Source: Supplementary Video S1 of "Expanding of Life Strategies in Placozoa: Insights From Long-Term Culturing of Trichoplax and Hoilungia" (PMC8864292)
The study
The authors kept four placozoan species (haplotypes H1, H2, H4 and H13) in culture for years on algae or rice grains, and recorded their body forms, feeding, locomotion and reproduction. Placozoans are small, flat, transparent marine animals that glide on cilia.

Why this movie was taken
It is part of the survey of body shapes seen in culture. It shows one living Trichoplax adhaerens (haplotype H1, Grell's strain, originally from the Red Sea). The matching still is in the figure group for animals fed on a biofilm of the green alga Tetraselmis marina, so the speckled background is probably that algal mat. Single panel, low-magnification light microscopy; no fluorescent marker is stated and colours are not reporters. A printed clock runs from 00:00:00 to 00:08:58, most likely hours:minutes:seconds (about 9 min). Scale bar 1 mm. No experimental treatment of this animal is stated.

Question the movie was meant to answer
What is the body form of this animal, and how do its outline, interior and position change over time?

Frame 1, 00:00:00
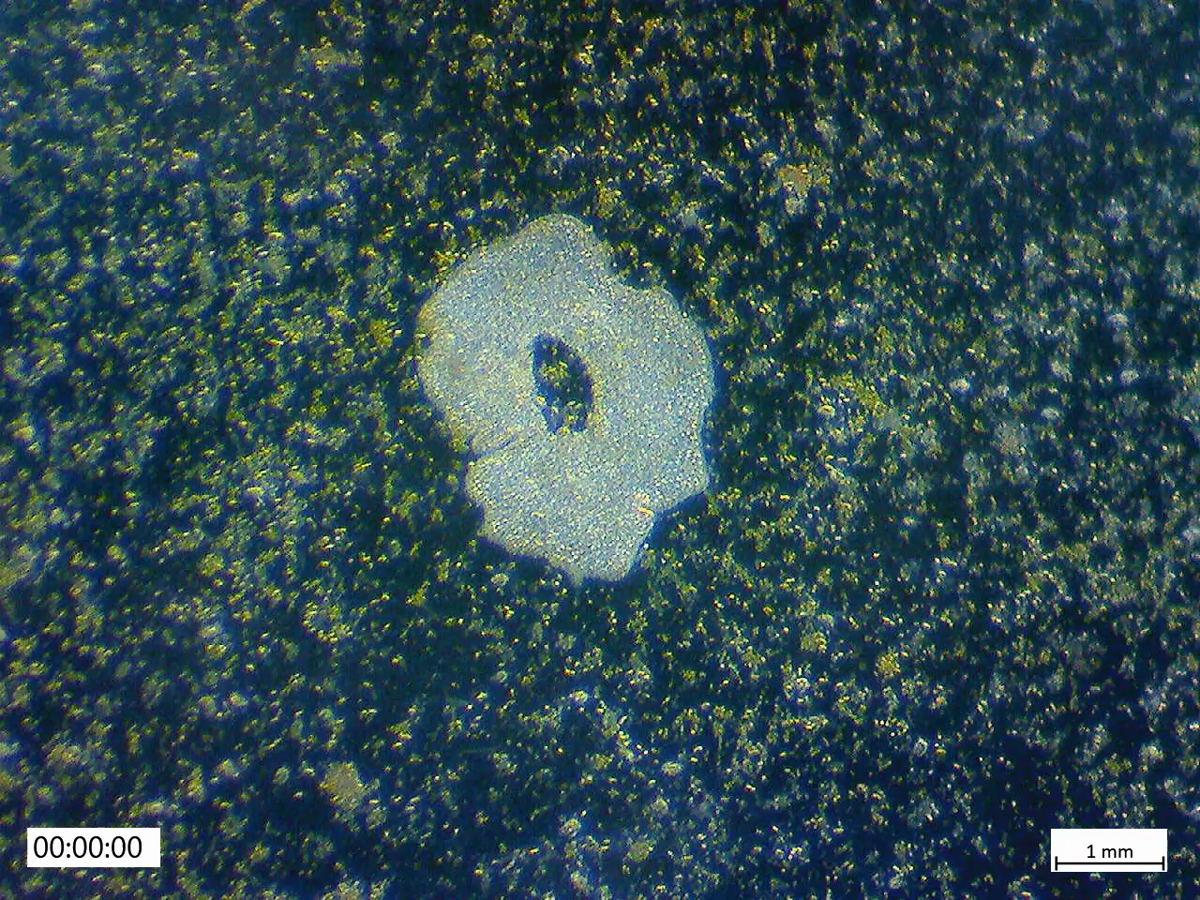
This *Trichoplax* is a ring: a flat sheet of tissue about 2.7 by 3.3 mm, pierced by an opening roughly 0.9 mm long. The speckled, probably algal, mat shows through that opening as it does outside the animal, so the gap appears to span the full thickness of the body.

In placozoans generally, a thin upper epithelium covers a thicker lower one, with branching fiber cells between. There are no muscles, synaptic nerves, mouth or gut. Cilia on the lower epithelium carry the animal over its food, and secretory cells there release enzymes that digest algae outside the body. Epithelial cells, notably the upper ones, can contract quickly, and secreted peptides help coordinate behaviour. With no fixed body axis in the plane of the disc, the outline can be remodelled freely.

Here the margin is lobed, with uneven bays and projections, which suggests that different sectors are pulling or spreading independently. A narrow cleft runs inward from the margin toward the opening but does not clearly reach it. It could be a fold, a seam where two lobes met to close the ring, or a weak point where the ring may open; one frame cannot decide. The movie tests whether the hole and cleft persist as the animal moves and reshapes itself.

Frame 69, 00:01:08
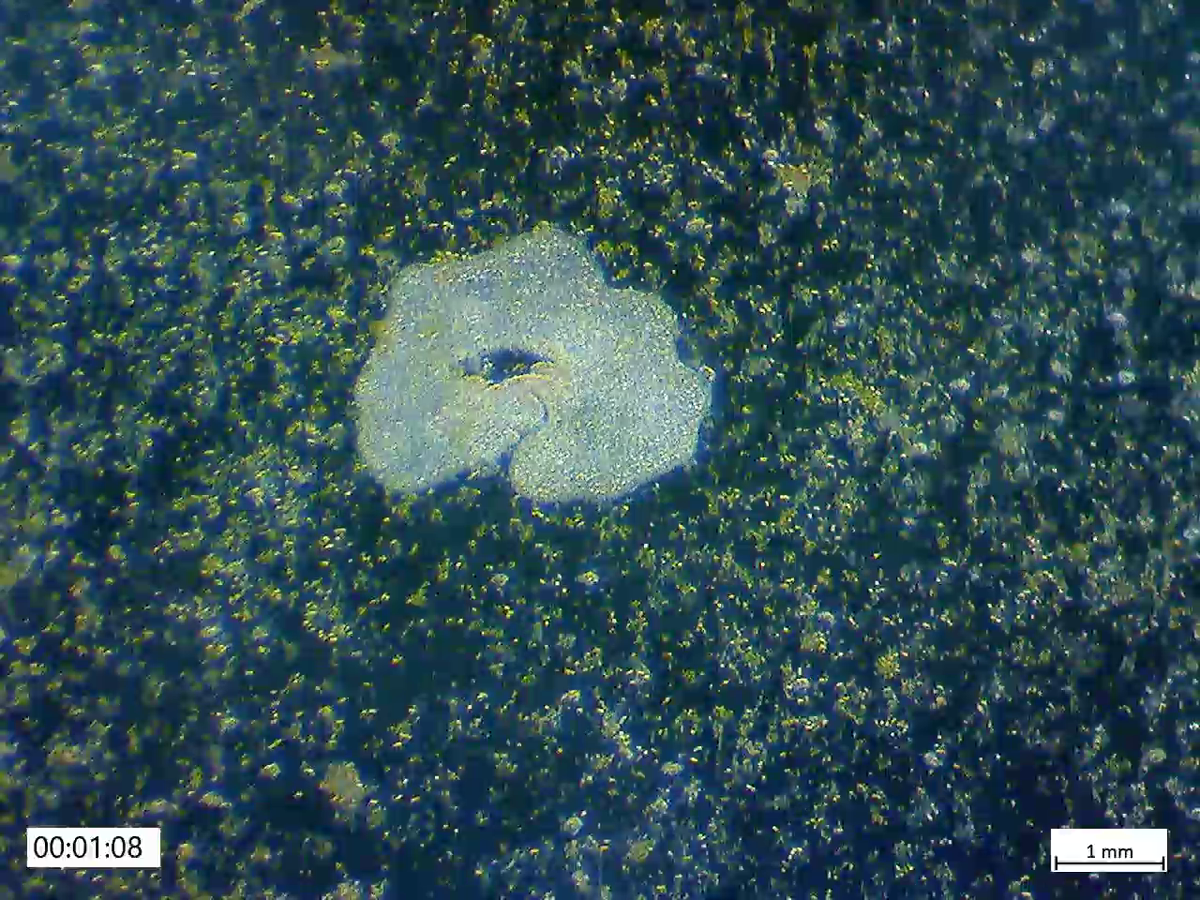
The ring is sheared by its own tissue more than it travels. The margin on the cleft side spreads outward by about 0.6 mm, while the lobe beyond the cleft swings round and draws in by about 0.7 mm, and the opposite margins barely move. The body changes from taller than wide to about 3.3 by 2.5 mm, and its centre shifts only about 0.4 mm in 68 s (roughly 6 µm/s). The moving margins reach roughly 10 µm/s, so this is probably ciliary gliding in different directions by different sectors, plus contraction; growth is far too slow.

The opening turns with the neighbouring tissue and narrows steadily to a slit about 0.75 by 0.3 mm. Its rim bunches on the cleft side, so compression probably squeezes it, though contraction of rim cells could contribute.

The original straight cleft does not simply persist. Its inner line shortens as its mouth opens into a notch by about 00:00:21; then the lobes crowd together again, and by 00:00:54 a new curved line runs from the notch toward the opening. A bridge of tissue still appears to keep the ring closed. The curve suggests two lobes pressed or folded together, but an old seam or an advancing split remains possible.

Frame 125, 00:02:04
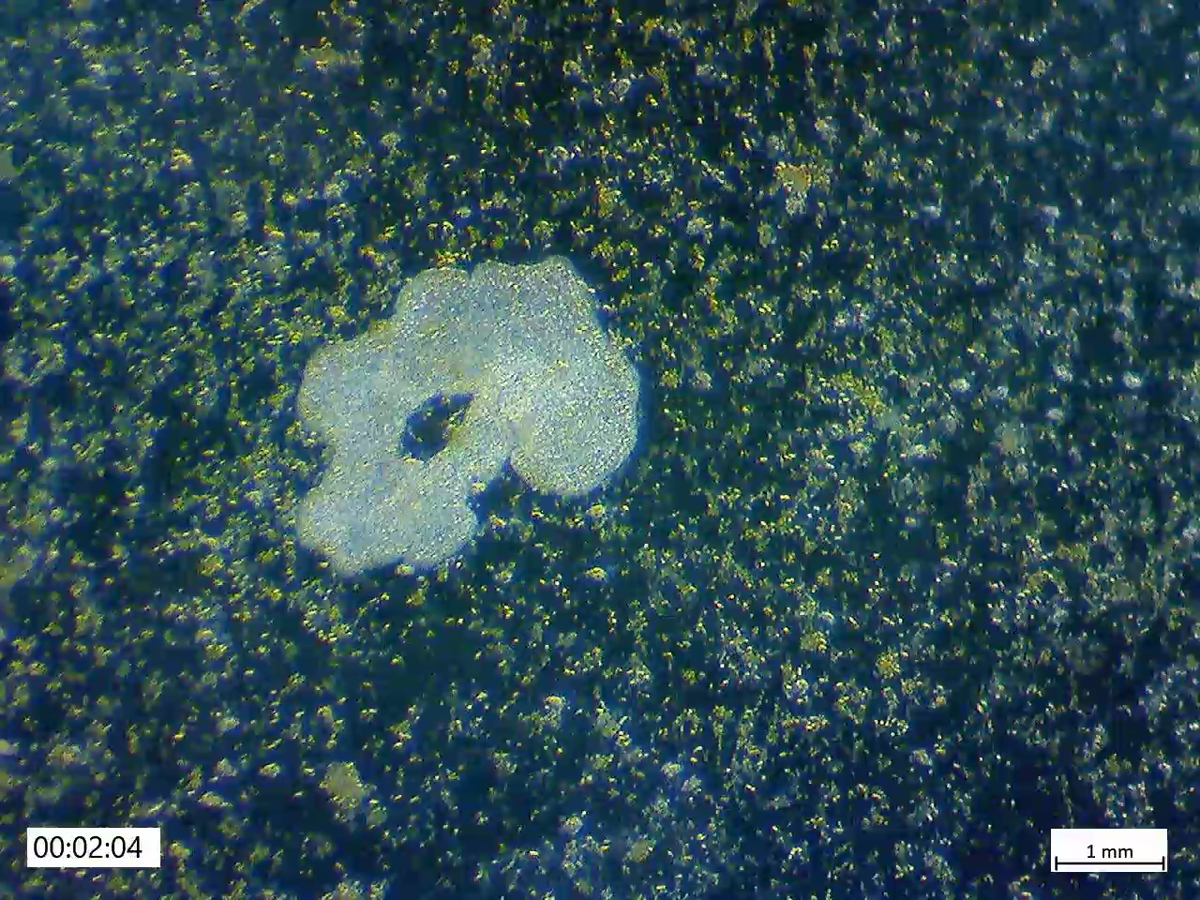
The ring now travels as well as deforming: its body shifts about 0.7 mm in 56 s (roughly 13 µm/s), a speed compatible with ciliary gliding. The lobe on one side of the cleft leads, extending about 0.8 mm over the mat, while the far margin on the other side withdraws by about 0.6 mm and rounds off. The trailing tissue is probably dragged along, gliding or contracting; the outline alone cannot separate these.

The opening first narrows further, until tissue nearly divides it at about 00:01:27, then widens to about 0.8 by 0.4 mm as the leading lobe pulls away. This reversal suggests that regional compression and stretch set its size, rather than steady healing.

The two lobes part, turning the cleft into an open bay, and its curved inner line fades. That favours lobes pressed or overlapped together over an advancing split. A bridge of roughly 0.4 mm still keeps the ring closed, while a new bay in the opposite margin begins to pinch the leading lobe into a neck around the opening.

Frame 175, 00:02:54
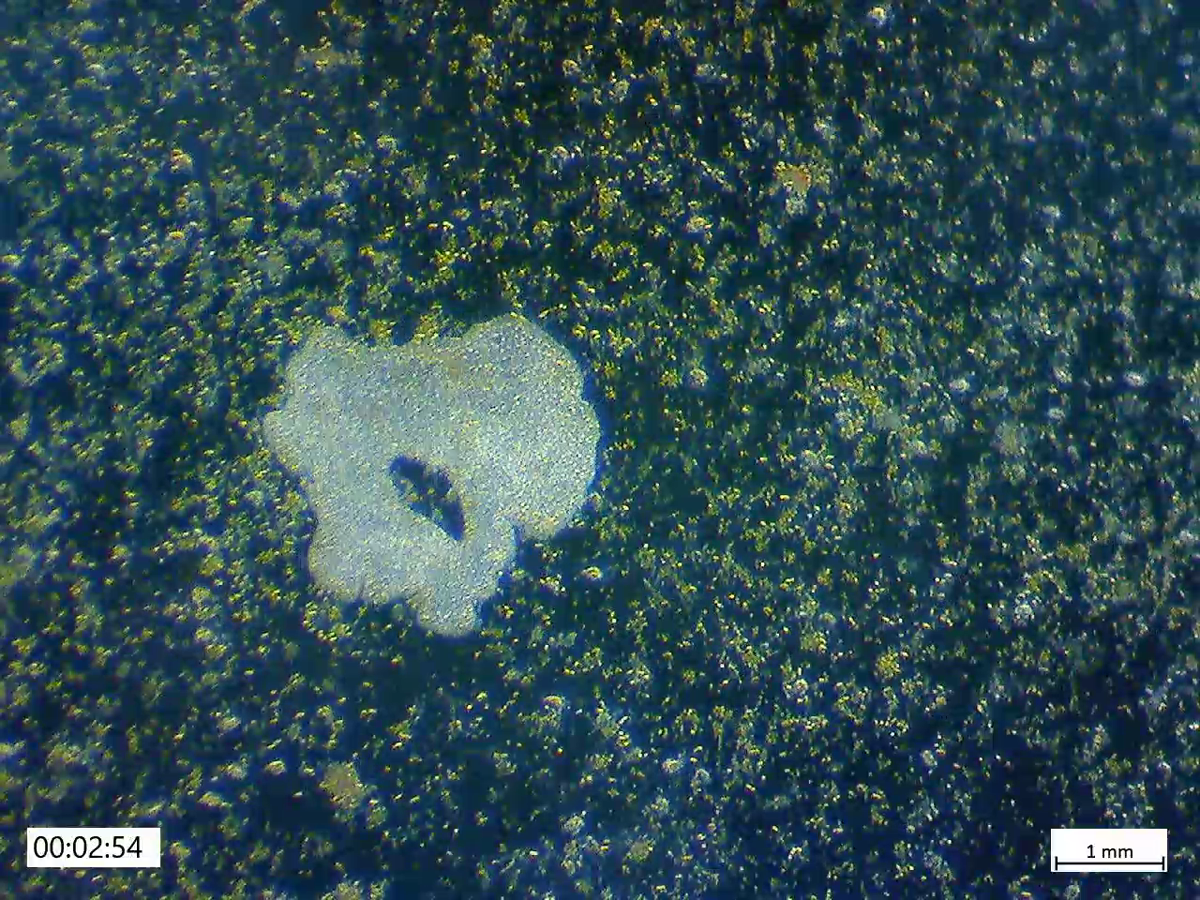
The ring keeps gliding while its course bends toward the cleft side, its centre shifting roughly 0.5 mm in 50 s (about 11 µm/s), slightly slower than before. The leading lobe advances about 0.5 mm and the rear margin withdraws by a similar amount, so overall size hardly changes. That fits cilia carrying the whole sheet while its sectors slide past one another.

The opening reports this internal shear. It rounds up by about 00:02:21, then stretches along a nearly perpendicular axis into a slit about 1.0 by 0.4 mm. Because the body does not turn by that much, the rim tissue is probably being restretched as the leading lobe swings toward the cleft side.

That swing briefly pinches the cleft into a thin gap, which then relaxes to a shallow notch; a bridge of about 0.4–0.5 mm still closes the ring. The neck I described as beginning to form has instead broadened as the opposite bay flattened, which suggests transient deformation rather than commitment to fission.

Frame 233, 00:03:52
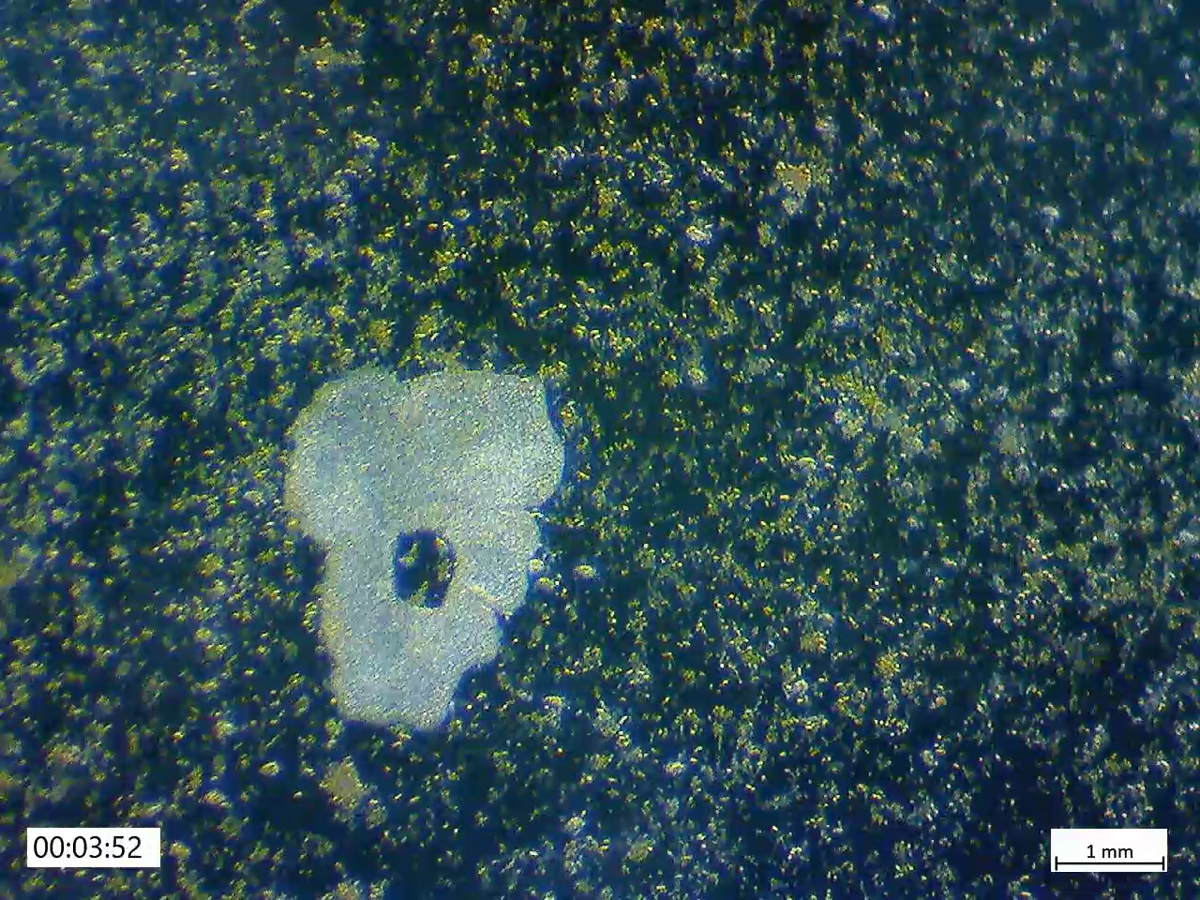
The ring alternates between drawing in its rear and extending its front. The rear margin withdraws about 0.2 mm by 00:03:13 while the front holds nearly still. The leading tissue then surges about 0.65 mm in 20 s (roughly 33 µm/s) before slowing. This probably reflects ciliary gliding that is uneven across sectors, with cell contraction perhaps adding to it. The sheet lengthens to about 3.3 mm and narrows to 2.5 mm with little apparent change in area, so tissue is redistributed.

As the front pulls away, the oblique opening rounds up by 00:03:23, then settles as an oval of about 0.7 by 0.55 mm, aligned with travel. This again fits changing tension around a persistent hole.

The old notch presses shut, and two clefts then indent the compressed flank. The one nearer the front runs inward as a sharp line to within roughly 0.1 mm of the opening. My 0.4–0.5 mm bridge may therefore have partly been apposed lobes; a fold or a tear is also possible. The ring has not visibly opened.

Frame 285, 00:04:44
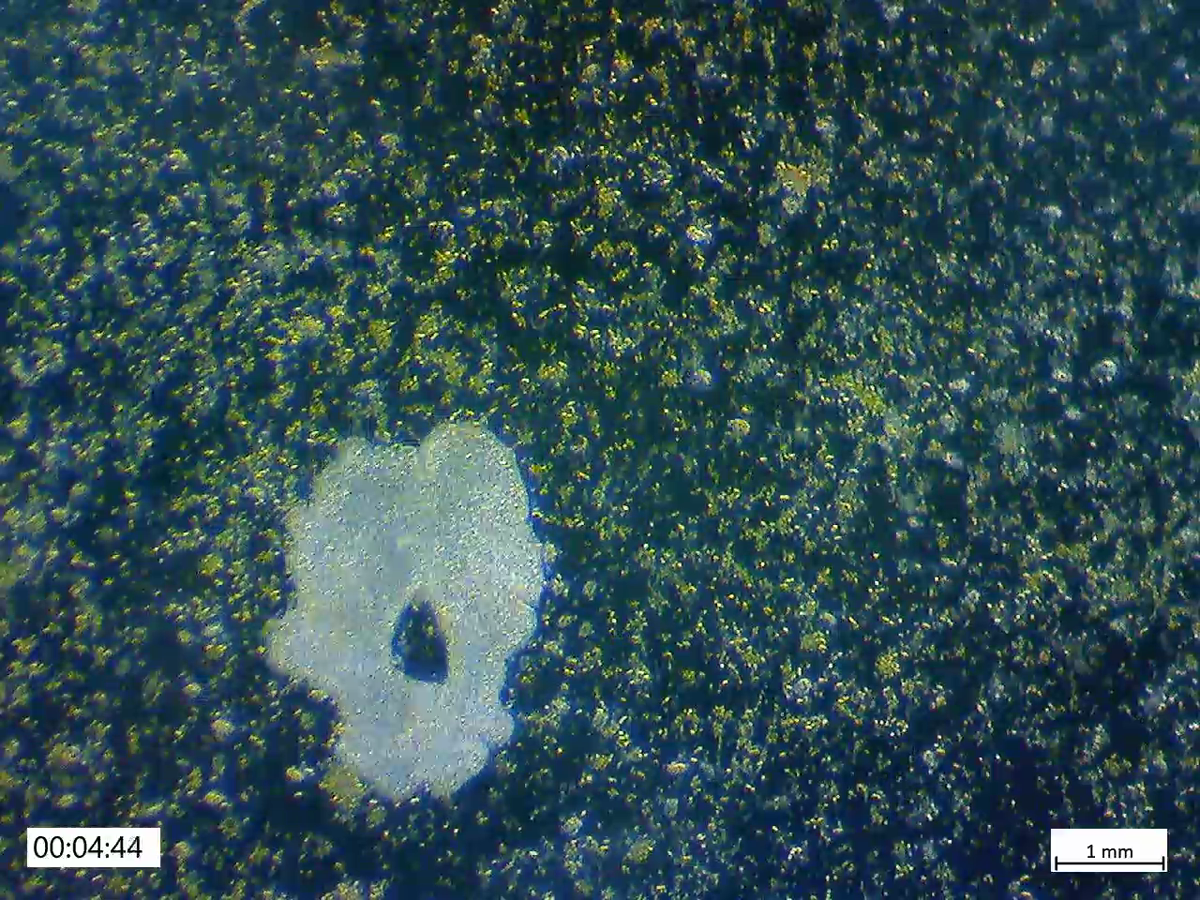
The ring keeps gliding at about 13 µm/s, but its leading tissue shifts from a narrow thrust to a broad spread. The front first pushes out as a tapered tip, about 0.3 mm in 9 s, and stretches the body to roughly 3.5 mm. It then slows, and its last advance stalls as the front widens into several small lobes beside a clump on the mat. Contact could slow it, but nothing here proves this or shows feeding. From about 00:04:27, the flank opposite the clefts sends out a side lobe, so sectors probably still differ in ciliary drive or contraction.

The cleft that nearly reached the opening smooths out by about 00:04:09 without breaching the ring. This argues against a tear and favours a fold or pressed lobes. Its neighbour sharpens, then largely relaxes, while another groove deepens between the two rear lobes. Clefts thus form and fade with local crowding. The hole persists, moving with the tissue and drawn into a teardrop about 0.75 by 0.5 mm.

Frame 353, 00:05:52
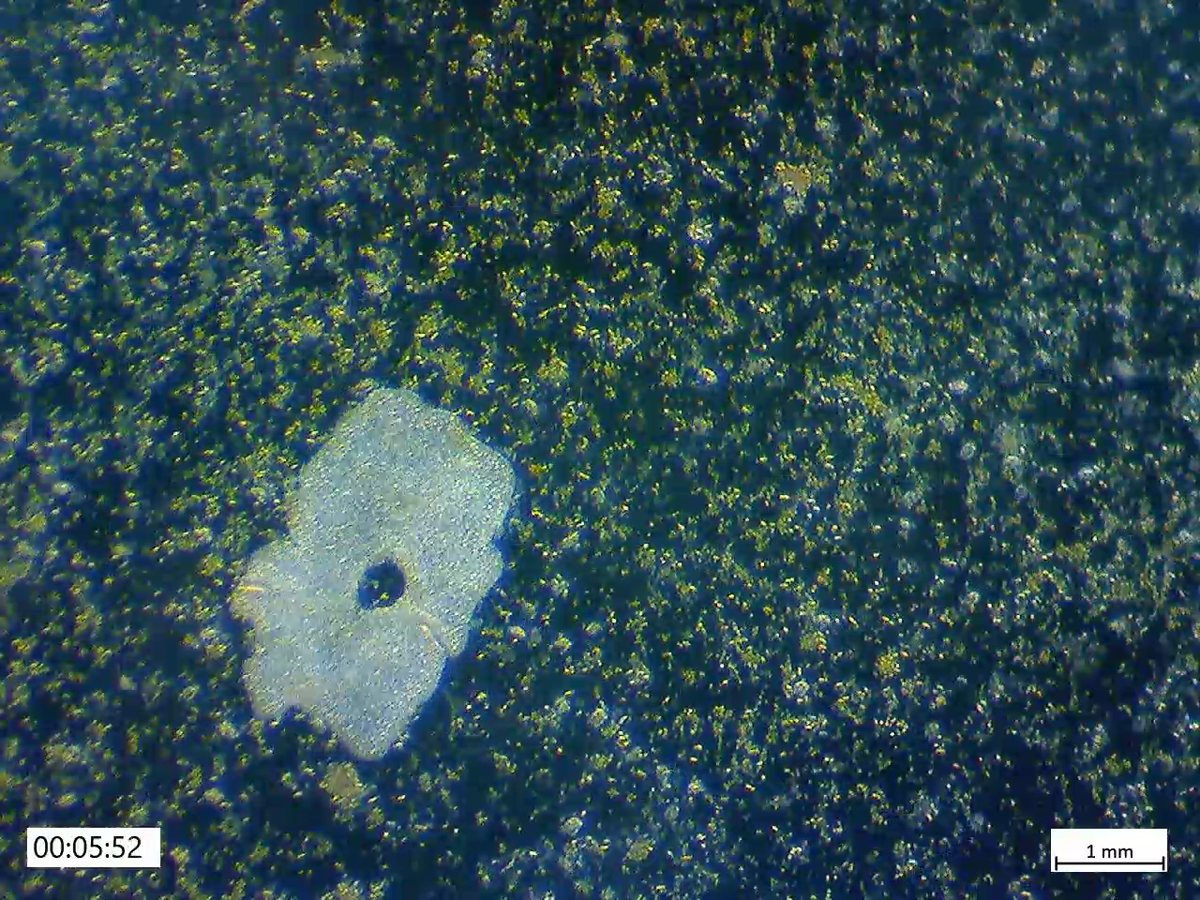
The ring reverses its travel, and the reversal begins at the clump end. Until about 00:05:07 the old rear still draws in by about 0.25 mm while the old front barely advances. The old front then withdraws first, by roughly 0.2 mm by 00:05:23, while the old rear has moved out less than 0.1 mm. Only after that does the old rear surge, gaining about 0.5 mm in the next 30 s (roughly 16 µm/s) as the whole sheet leaves the clump and drifts sideways. These speeds suit ciliary gliding and fit an animal with no fixed front. Ciliary drive probably shifted between sectors; whether touching the clump prompted it is unknown.

The tissue also covers about 6% less area by 00:05:07 than at 00:04:44, so some contraction, thickening or overlap probably accompanies the turn. Compression squeezes the opening to a slit about 0.7 by 0.25 mm. As the body lengthens the other way the opening rounds up to about 0.45 mm, but even round it encloses only about half the area it had at 00:04:44. Sustained compression and slow closing both fit this.

The groove between the old rear lobes presses shut and smooths out as they become a single broad front. A new crease, meanwhile, cuts in from the cleft-side flank to within about 0.2 mm of the opening, and a shorter one marks the opposite flank, probably where trailing tissue folds or overlaps. The ring stays closed.

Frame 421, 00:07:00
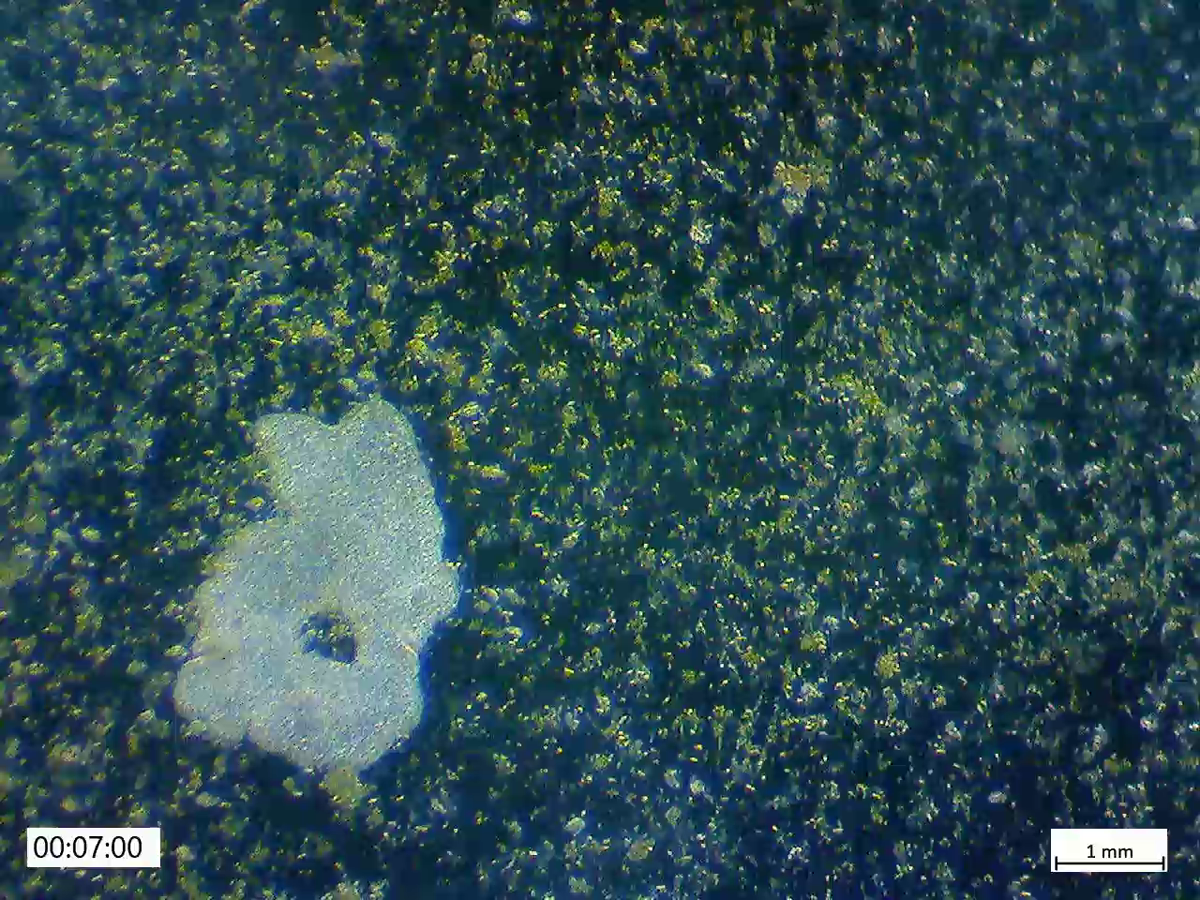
The ring abandons the reversal, which now looks like a detour of about a minute rather than a lasting change of direction. The end leading away from the clump gains only another 0.1 mm or so and then holds, while the other end, which draws back slightly at first, extends to the clump by about 00:06:26. The body therefore lengthens from about 3.4 to 3.6 mm before relaxing to about 3.5 mm. Meanwhile the whole sheet drifts sideways about 0.5 mm in 68 s (roughly 7 µm/s), still within reach of ciliary gliding. The two ends probably drive in opposite directions for a while and stretch the sheet as the flanks slip across, though adhesion or contraction could also act.

Around 00:06:26 this stretch draws the opening into an oblique slit about 0.55 by 0.3 mm. It relaxes to about 0.55 by 0.4 mm as tissue broadens around it, returning to about the area it had at 00:05:52 but not to its earlier size. Mat specks show inside it, supporting a full-thickness hole.

The cleft-side crease sharpens almost to the rim, then shortens and fades without breaching the ring, as a reversible fold would. In the last 11 s the stalled end draws in and notches into two lobes, so neighbouring sectors are probably diverging.

